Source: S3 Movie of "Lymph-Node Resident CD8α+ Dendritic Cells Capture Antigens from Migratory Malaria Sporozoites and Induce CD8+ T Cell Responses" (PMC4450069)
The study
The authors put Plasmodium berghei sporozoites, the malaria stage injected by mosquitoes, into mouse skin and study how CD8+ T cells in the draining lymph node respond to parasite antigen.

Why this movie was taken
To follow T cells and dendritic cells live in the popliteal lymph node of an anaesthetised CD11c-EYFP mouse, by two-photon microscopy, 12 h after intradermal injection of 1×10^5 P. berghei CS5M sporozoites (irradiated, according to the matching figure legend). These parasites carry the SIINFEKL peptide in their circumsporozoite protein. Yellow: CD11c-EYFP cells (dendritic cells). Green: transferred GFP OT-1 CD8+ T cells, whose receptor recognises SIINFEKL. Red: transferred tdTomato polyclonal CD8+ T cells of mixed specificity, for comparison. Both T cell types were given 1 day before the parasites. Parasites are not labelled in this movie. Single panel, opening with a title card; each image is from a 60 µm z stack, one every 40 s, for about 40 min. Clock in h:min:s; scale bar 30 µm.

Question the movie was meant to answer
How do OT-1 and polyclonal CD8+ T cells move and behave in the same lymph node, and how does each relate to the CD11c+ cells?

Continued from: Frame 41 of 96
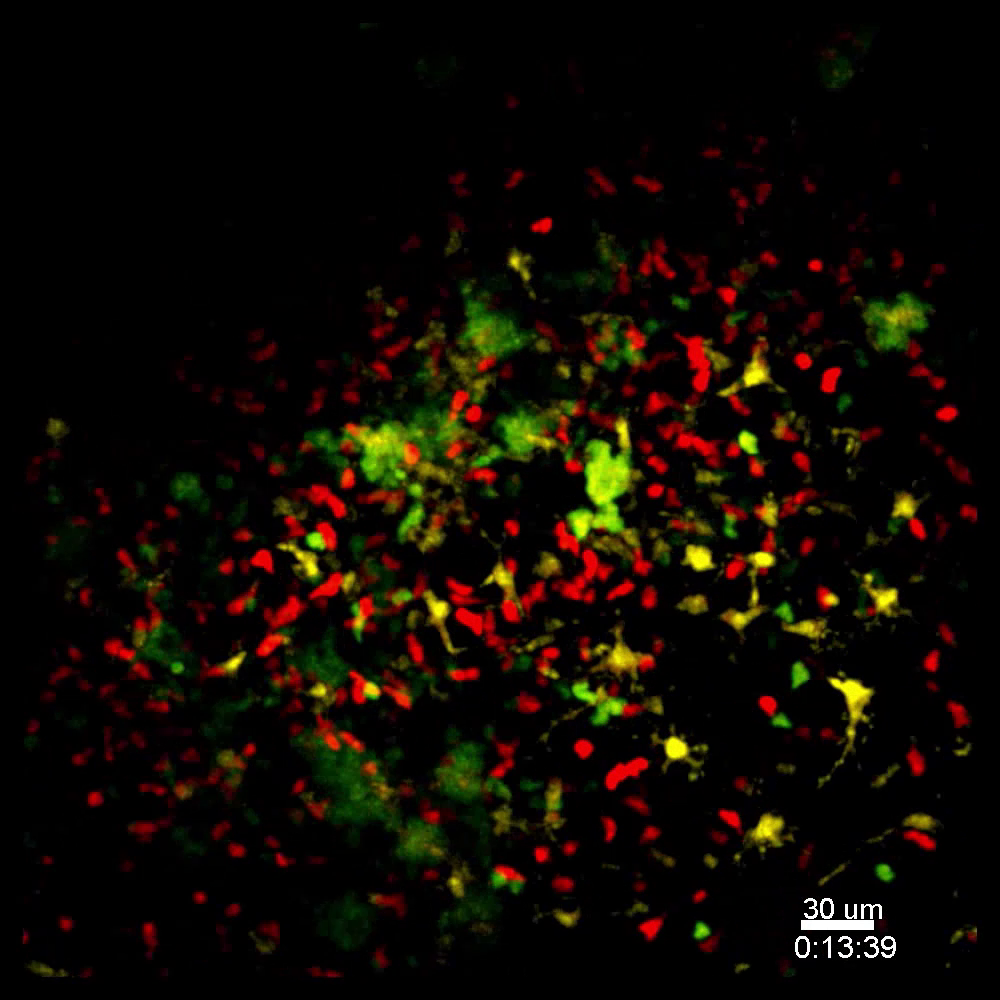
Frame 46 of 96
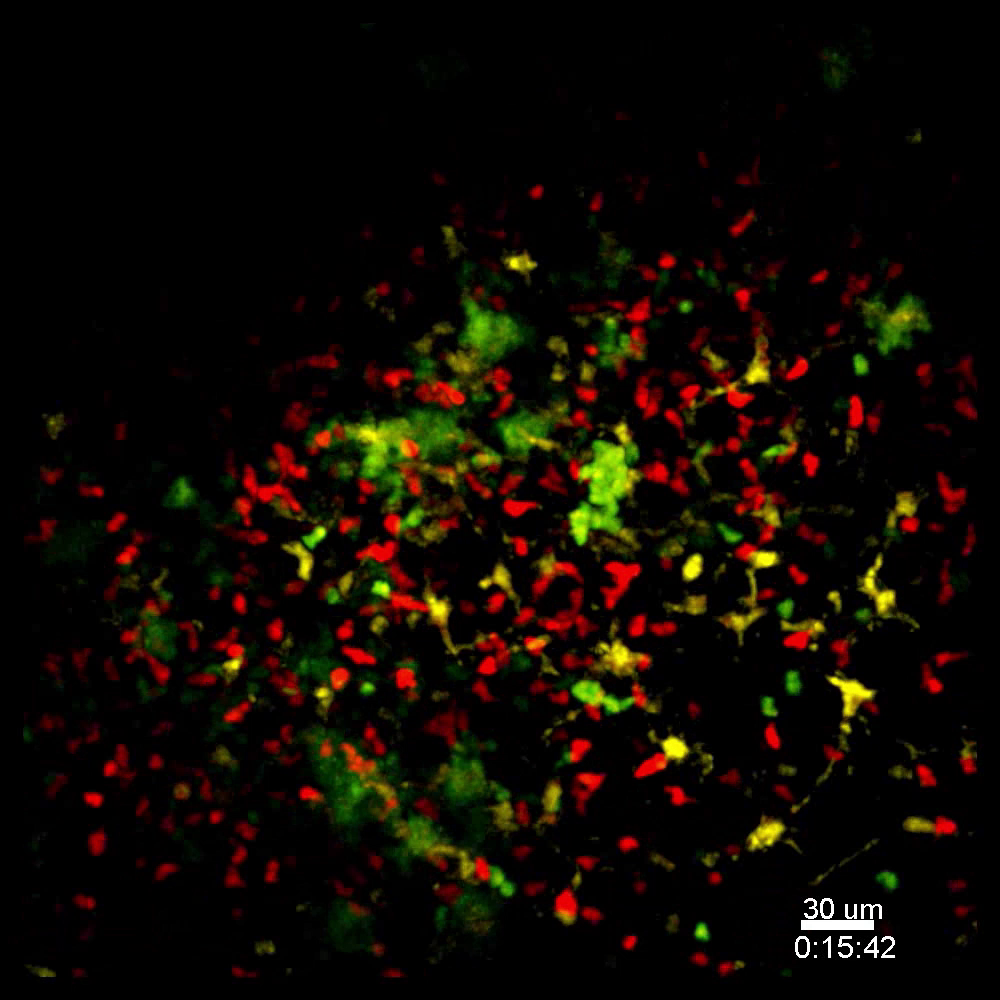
The arrest now outlasts fifteen minutes, and the left-hand cluster gives better evidence of a presenting cell inside it. Its compact CD11c-EYFP signal spreads into elongated arms while the OT-1 cells stay around them, as expected if a dendritic cell is remodelling beneath attached T cells. Signal overlap in the projected stack still prevents certainty.

Held OT-1 cells keep changing shape. The central cluster's lower lobes draw into a taper, the group beside the branched CD11c+ cell compacts again, and the lone cell on the spindly CD11c+ cell elongates without leaving. Other OT-1 cells between that cell and the next CD11c+ cell shift and regroup, so they are probably still searching.

Most polyclonal cells change places, and several line up briefly across the lower-left cluster before the line breaks up. One rounded polyclonal cell, however, has kept its place at the flank of the left-hand cluster since the first minute, about fifteen minutes in all. A rare antigen match, a local signal from the cluster or simple crowding could hold it. Lingering is therefore not exclusive to OT-1 cells, only much commoner among them.

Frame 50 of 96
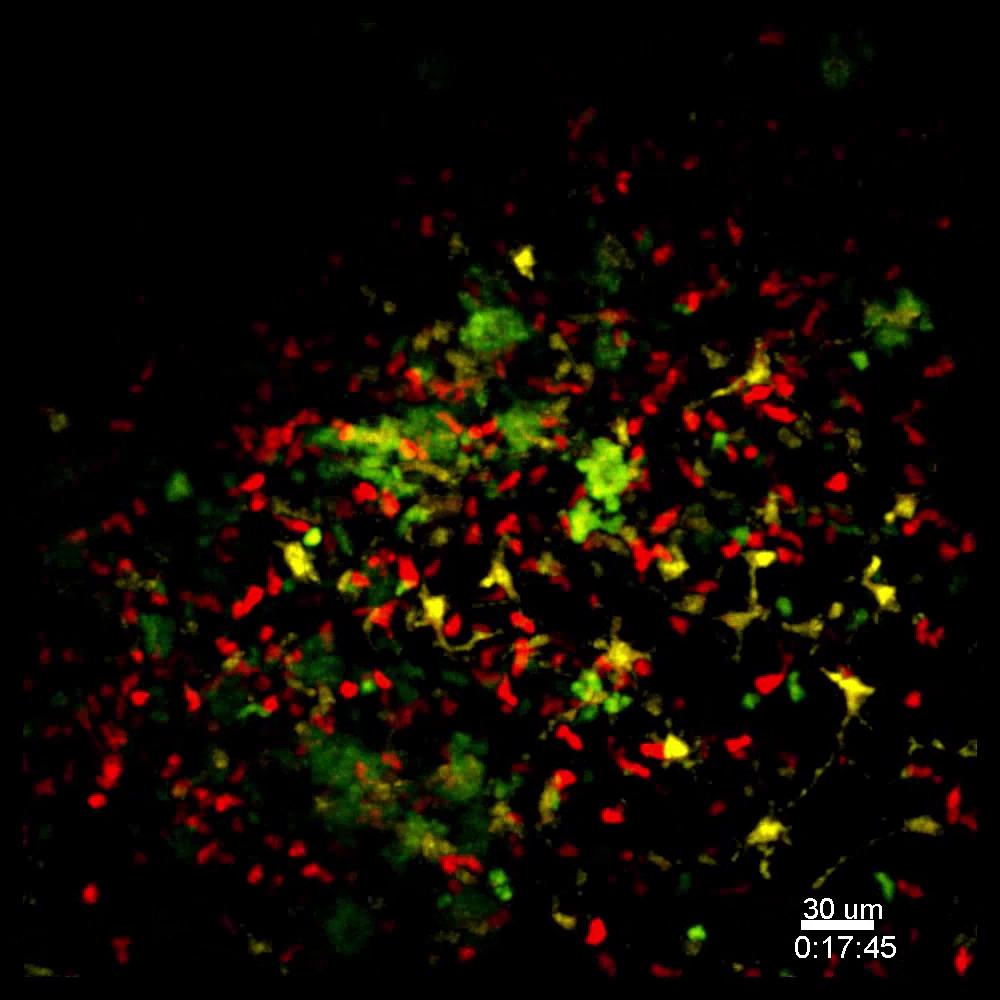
The group beside the branched CD11c+ cell again looks held by a dendritic process. Its OT-1 cells loosen from a compact clump and chain into separate rounded cells, which exposes the CD11c-EYFP core among them, yet none clearly leaves. Adhesion to that core and its process, more than T cell–T cell adhesion, probably keeps them there, although depth overlap remains possible.

The central cluster also stays anchored but narrows between its upper mass and lower lobe, with single cells showing at its edge. On the spindly CD11c+ cell, the lone OT-1 cell rounds up as its partner's body thickens, so both remodel while the pairing lasts.

To the right of the central cluster, OT-1 cells behave unevenly: some inch forward by a cell width or less, while a bright elongated one is gone within 40 s, having moved off or changed depth. Most polyclonal cells rearrange. One, however, has rested against the branched CD11c+ cell's flank for about five minutes, opposite the usual brief encounter.

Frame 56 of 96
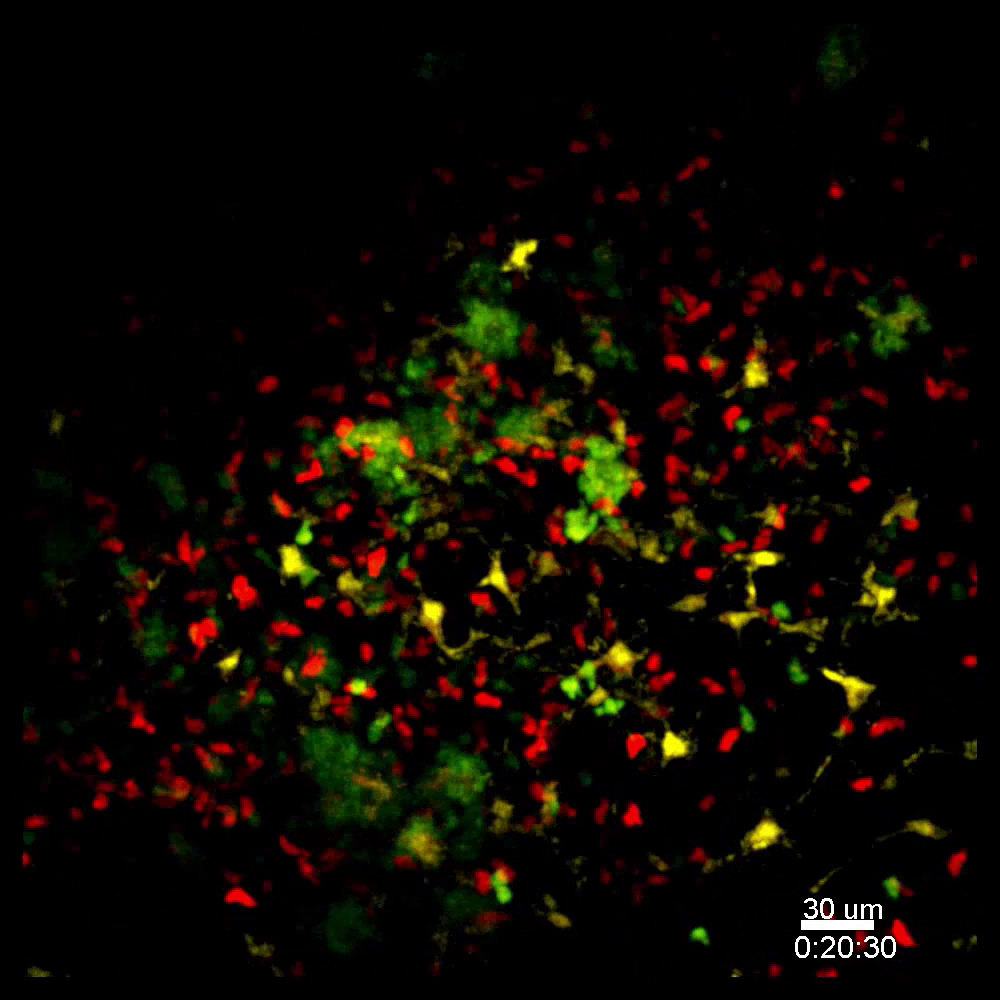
The OT-1 arrest now passes twenty minutes, and for the first time a new gathering seems to begin. Just above the left-hand cluster, beside CD11c+ bodies, a few OT-1 cells draw into a patch about 10 µm across where only faint signal lay before. They may be newly recruited by a presenting cell, though tissue drifting in depth could also bring them into view.

The group beside the branched CD11c+ cell stays as separate rounded cells around its small CD11c-EYFP core, so cells probably attach individually to the presenting surface. The left-hand cluster's elongated CD11c-EYFP signal draws back while its OT-1 cells hold on. The lone OT-1 cell on the spindly CD11c+ cell stretches without detaching.

Most polyclonal cells show the opposite outcome. Those crowding a CD11c+ cell below and right of the central cluster disperse, and another CD11c+ cell to the upper right shortens its process by roughly half as its neighbours move off. A few polyclonal cells do stay: one remains on the branched cell's flank, and a rounded one has sat beneath a CD11c+ cell toward the right side of the node since the first image.

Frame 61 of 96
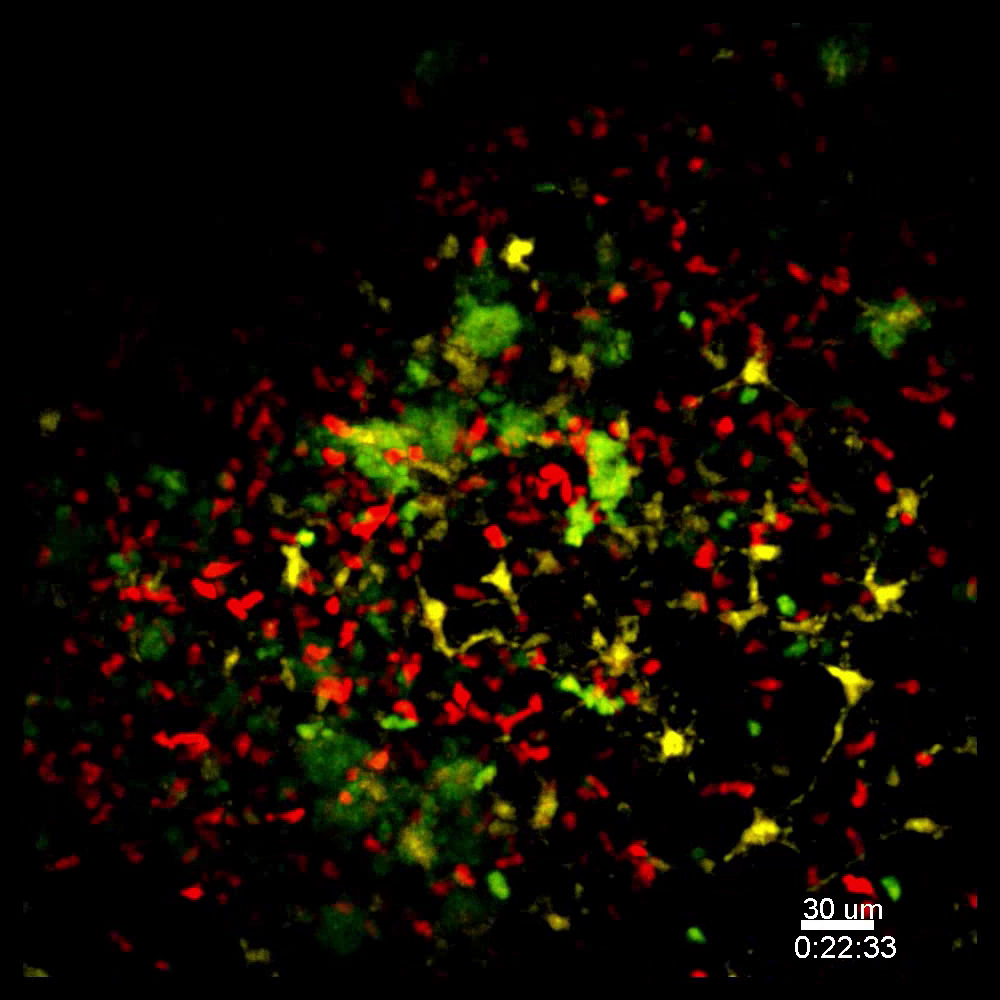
The held OT-1 cells remain anchored past twenty-two minutes, while a few mobile ones now turn up against the deeper lower clusters. Bright OT-1 cells that were scattered above these clusters give way to others along their upper edge, and one appears at the right-hand margin. This could be continuing recruitment by antigen-bearing cells or local chemokines, but they may only be passing or rising from deeper tissue. The new patch above the left-hand cluster also persists.

The OT-1 group beside the branched CD11c+ cell closes from separate cells into a continuous bar without leaving, even as that cell pushes up a looped arm on its far side. Contact thus outlasts marked remodelling by the likely partner. On the spindly CD11c+ cell, the partner elongates and its OT-1 cell stays.

To the upper right, the CD11c+ cell that had shortened its process extends fine arms both ways, and an OT-1 cell now sits beneath it, a possible new encounter. The large bright CD11c+ cell at the right thickens its downward arm again after it had looked broken into pieces. Most polyclonal cells keep rearranging, and the one beside the bright CD11c+ cell below the small OT-1 group is gone, while the one on the branched cell's flank stays.

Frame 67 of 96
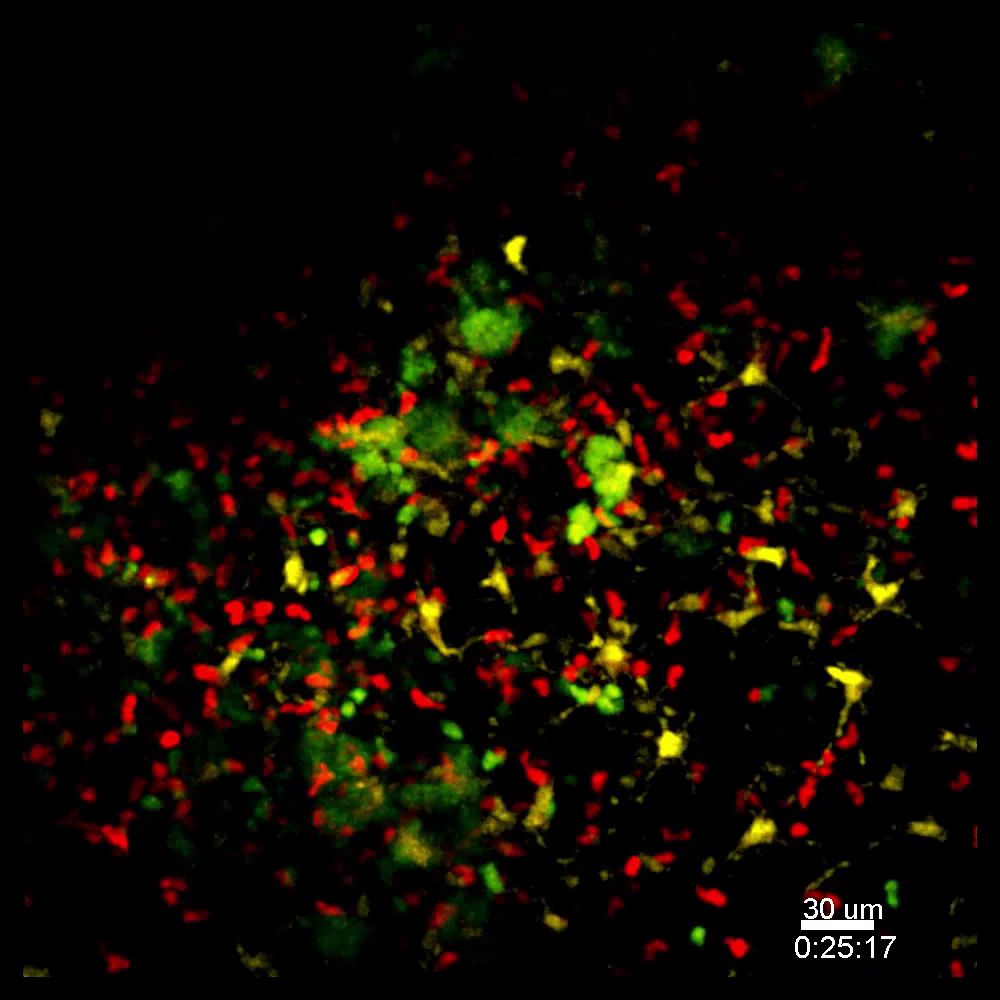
Antigen-driven holding persists past twenty-five minutes, though one long pairing may be loosening. The lone OT-1 cell on the spindly CD11c+ cell stretches sideways, then rounds up with a narrow gap opening between them; it may have detached, or still touch a process too dim to see. The OT-1 cell newly seen beneath the upper-right CD11c+ cell is no longer there, so that encounter was probably brief.

The larger groups hold. The central cluster divides into rounded lobes with CD11c-EYFP signal at its side, and the group beside the branched CD11c+ cell again opens into separate rounded cells that stay put.

Above the deeper lower clusters, one OT-1 cell appears to crawl steadily about 22 µm, near 8 µm/min, so some OT-1 cells still search. Polyclonal cells bunch beside the central cluster and scatter within about a minute, while two CD11c+ cells shorten long processes.

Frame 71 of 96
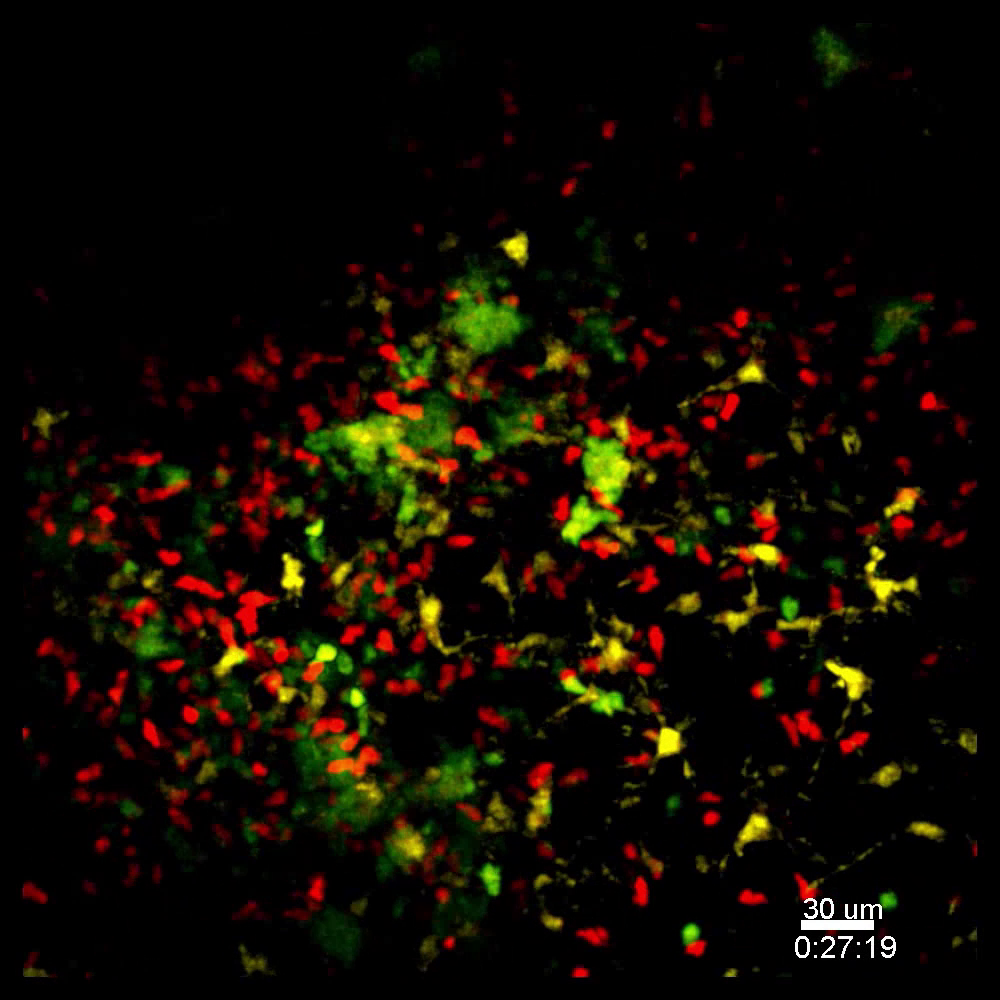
Antigen-driven arrest holds past twenty-seven minutes, and a second cluster appears to be assembling just above the left-hand one. Its OT-1 cells, a small patch seven minutes ago, now form a rosette of distinct lobes about 15–20 µm across beside CD11c+ bodies, with polyclonal cells pressing at its edges. Recruitment to a presenting cell is the likeliest reading, since neighbouring CD11c+ bodies look much the same, but a shift in imaged depth is not excluded.

The OT-1 group beside the branched CD11c+ cell draws apart into two clumps with a branching CD11c-EYFP strand running between them, yet both stay put. T cells held mainly to one another would be less likely to part this way.

The lone OT-1 cell above the spindly CD11c+ cell does not leave, so my suggestion that it had detached now looks weaker. It bends into a crescent, and OT-1 signal then extends toward its partner, either its own trailing part or a second, dimmer cell. The central cluster's lower lobe flattens and branches, and a polyclonal cell appears in the gap above it, either squeezing through or crossing at another depth. Elsewhere small OT-1 cells shift and regroup, probably still searching.

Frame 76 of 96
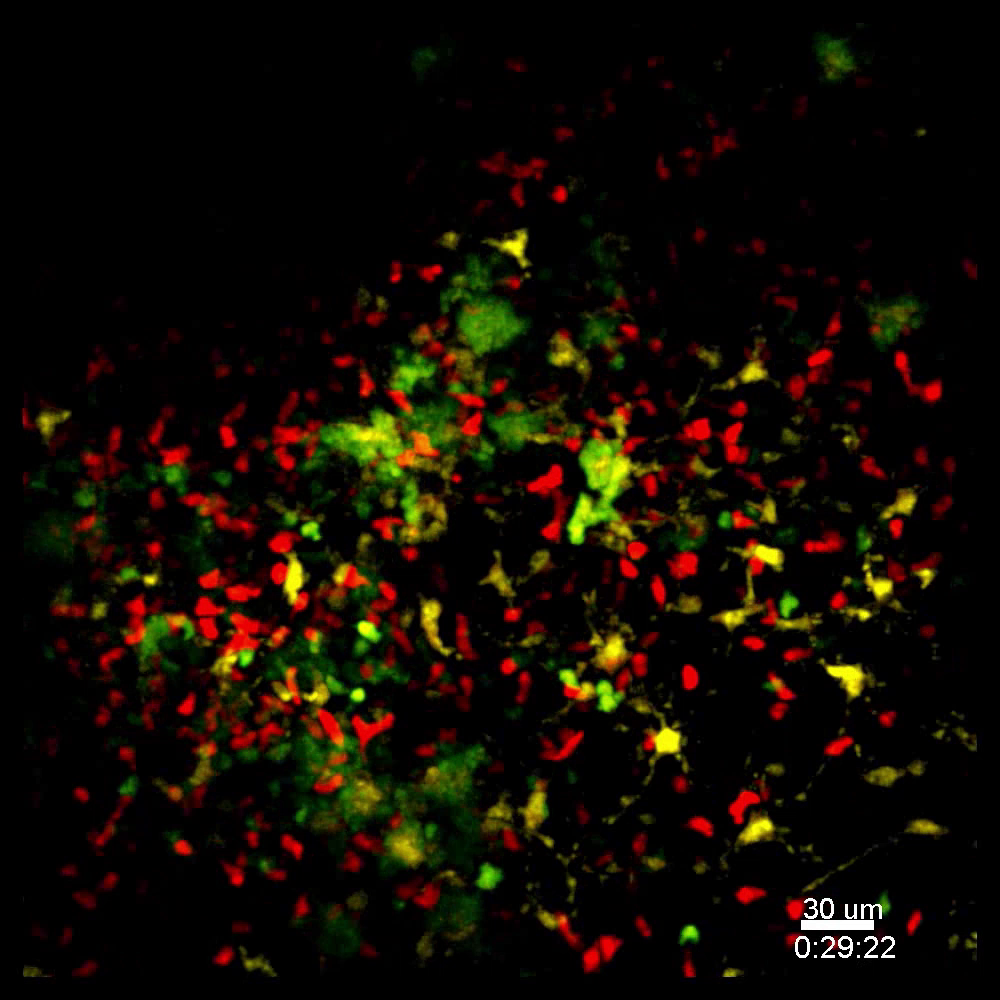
Antigen-driven holding passes twenty-nine minutes, and the central cluster shows that it can absorb local disturbance. The gap between its upper mass and lower lobe closes, and the polyclonal cell no longer shows there. Other polyclonal cells line its flank without joining, so proximity to arrested OT-1 cells does not itself retain a T cell.

The OT-1 group beside the branched CD11c+ cell also stays. A polyclonal cell meets one end and then appears between the two clumps, partly covering the dendritic strand, which had just been at its most prominent. The strand still shows as a core with a fine process, so the likely anchor persists; only direct contact remains unproven.

The OT-1 rosette above the left-hand cluster fills out further. Among the deeper left-hand OT-1 cells, one elongates, then rounds up, apparently moving about 20 µm in two minutes, consistent with searching, while a close neighbour barely moves. Polyclonal cells briefly line up along another CD11c+ cell's process, then disperse as it shortens. The lone OT-1 cell above the spindly CD11c+ cell remains, rounded again, but its contact is still unclear.

